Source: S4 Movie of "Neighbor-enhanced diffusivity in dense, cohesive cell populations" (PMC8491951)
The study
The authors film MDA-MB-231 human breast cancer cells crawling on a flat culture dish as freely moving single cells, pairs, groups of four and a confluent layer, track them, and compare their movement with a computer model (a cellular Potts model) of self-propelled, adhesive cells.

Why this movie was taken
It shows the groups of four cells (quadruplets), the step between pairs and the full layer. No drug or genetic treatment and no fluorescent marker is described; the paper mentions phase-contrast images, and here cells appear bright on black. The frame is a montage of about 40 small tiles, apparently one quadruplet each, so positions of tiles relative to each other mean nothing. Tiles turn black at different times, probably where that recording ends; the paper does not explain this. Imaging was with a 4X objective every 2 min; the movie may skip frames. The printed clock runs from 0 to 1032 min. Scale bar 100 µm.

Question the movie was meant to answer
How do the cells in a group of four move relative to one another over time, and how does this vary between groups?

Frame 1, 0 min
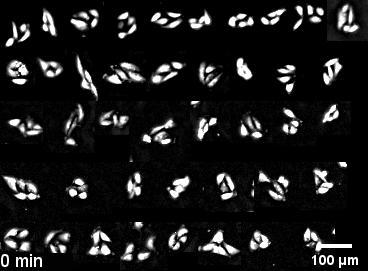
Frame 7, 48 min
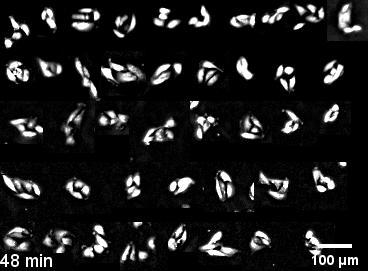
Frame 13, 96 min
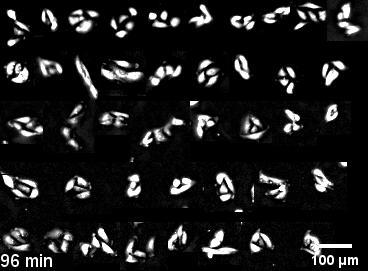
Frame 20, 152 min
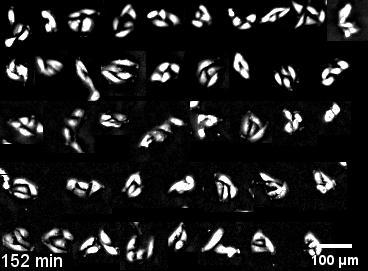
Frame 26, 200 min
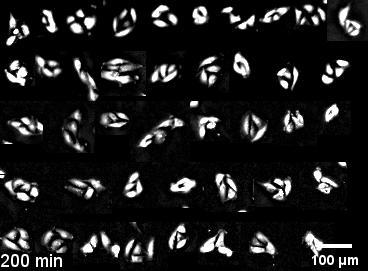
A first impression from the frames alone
Circling quadruplets share a preferred hand (mostly counterclockwise as displayed). My whole-movie tally gave 17 of 19 groups with a clear net turn going counterclockwise. The companion pair movie gave 37 of 53. Groups turn independently, start at different times and a few go the other way, so dish drift or a rotating camera cannot explain the excess. Nothing on a flat, unpatterned dish sets a hand, and a mirror-symmetric model of self-propelled adhesive cells should give equal numbers. Inference: an intrinsic chirality of the actin cytoskeleton biases how each cell slides along its neighbour. The turns are eye estimates, and the display may be mirrored, so only the bias and not its absolute sense is safe.

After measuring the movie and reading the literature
Small cancer-cell groups favour one turning direction
In one movie, 35 of 42 groups of four human breast cancer cells ended with a net counterclockwise turn as displayed and 7 with a clockwise one; pairs lean the same way more weakly, and the cause was not tested.

Three tests this claim needs could not be run: scoring per dish, calibrating image orientation, and disturbing actin. So the excess is seen; its cause is not.

Groups of four breast cancer cells circle on a plain dish, and the first reader said they share a hand. I measured every tile with a polar correlation that recovers known rotations and flips sign exactly when the image is mirrored. Of 42 groups, 35 ended with a net counterclockwise turn and 7 with a clockwise one; above 45 degrees it is 23 to 4. Optical flow gives 32 to 10. All five montage rows have a counterclockwise mean. Quadruplets turn equally fast in both directions but spend 1831 frames counterclockwise against 664 clockwise.

The bias is not absolute. Fifteen groups turn less than 45 degrees, two turn strongly clockwise, the bottom row splits only 3 to 2 among clear turns, and the first half of a recording predicts the second poorly (rho 0.25, p=0.11).

Pairs lean the same way, 38 of 59 by correlation and 40 of 59 by tracking. This is weak support: the mean rate is not significant, large turns show no significant excess by tracking or flow, the lean is nearly absent in three of five rows, and clockwise phases are faster. The confluent layer rotates very slightly the other way. The one model pair and one model quadruplet I measured both went counterclockwise, so absence in the model is assumed.

Tiles do not turn in step, which rules out camera rotation. Shared dishes, clonal neighbours and tile selection remain open. Intrinsic chirality is the best explanation at about 0.65, by analogy: Caco-2 nuclei always turn clockwise, and C2C12 reverses its hand under latrunculin A. The display may be mirrored, so the absolute sense is unknown.

The passages I read mention no preferred direction. Fig 3d shows, by eye, more rising than falling lines for 40 quadruplets, compatible with my 27 to 14 for the initial direction; reversals were unfolded, hiding the net bias. Fig 2c for pairs looks balanced. The second reply letter, supplementary figures and Figs 1 and 4-6 were not opened. The nearest paper, on free T84 colonies, found both directions equally likely. What is left as new is the excess in unconfined MDA-MB-231 quadruplets; eight searches found no report of it.

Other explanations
1. Chance: p=1.5e-5 for all quadruplets and 3e-4 for clear turns. If the true unit is the culture, the sample is far smaller; the row test gives p=0.017, but rows may not be dishes. About 6%.
2. Measurement asymmetry: excluded by exact mirror reversal and synthetics.
3. Camera rotation or drift: would be shared between tiles; step correlations are near zero and clear opposite turners exist. Under 1%.
4. Author selection: only undisturbed, non-dividing clusters were kept; no sign that hand played a part, but it cannot be excluded. About 5%.
5. Repeated tiles: the best lagged correlation between two tiles was 0.67, with no known duplicate run as a control; mirrored or rotated duplicates were not tested.
6. Clonal neighbours or one dominant dish: untestable here; the uneven pair rows make it plausible. About 12%.
7. External cue (flow, thermal gradient, tilt): these would give translation rather than a common hand, but cannot be excluded. About 7%.

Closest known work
Nearest: PMC9943890 (opened at keyword passages), freely expanding T84 colonies. Same: unconfined clusters rotate. Different: clockwise and counterclockwise were equally likely; it notes that rotation asymmetry in confluent MDCK was attributed to phenotype-specific chirality.
PMC12387757 (opened), single Caco-2 cells: nuclei rotate clockwise seen from above, by chiral actomyosin; single cells, not groups. It cites MDCK cells in 3D with a counterclockwise bias (Chin 2018, not opened).
PMC10942803 (opened), C2C12 myoblasts: counterclockwise alignment on rings, reversed by latrunculin A; confined, alignment rather than rotation.
PMC9729015 (opened), breast tumour lines weaken endothelial chirality; my word search showed no measurement of MDA-MB-231's own hand.
Tee 2023 (cell collectives): seen only in a reference list, not read.
Left as new: a direction excess in unconfined MDA-MB-231 quadruplets. Eight searches of the open literature found no such report; paywalled papers were not covered.

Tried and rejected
Second-moment orientation of pairs was unreliable: pairs that round up or clip the tile edge break the unwrapping; replaced by two-blob tracking and flow. Optical flow underestimates angle. Matching the Fig 3c example by eye suggests the second-row second tile from about frame 39, shown in the same sense; not computed, and it does not fix absolute orientation. The model movie has n=1 per group and its colour-channel tracking was not validated, with many steps near the search limit for the pair. Single-cell turning in S2 not attempted. I dropped an earlier claim that the bias is stronger in fours than in pairs: that difference was not tested. The first combined run returned nothing.

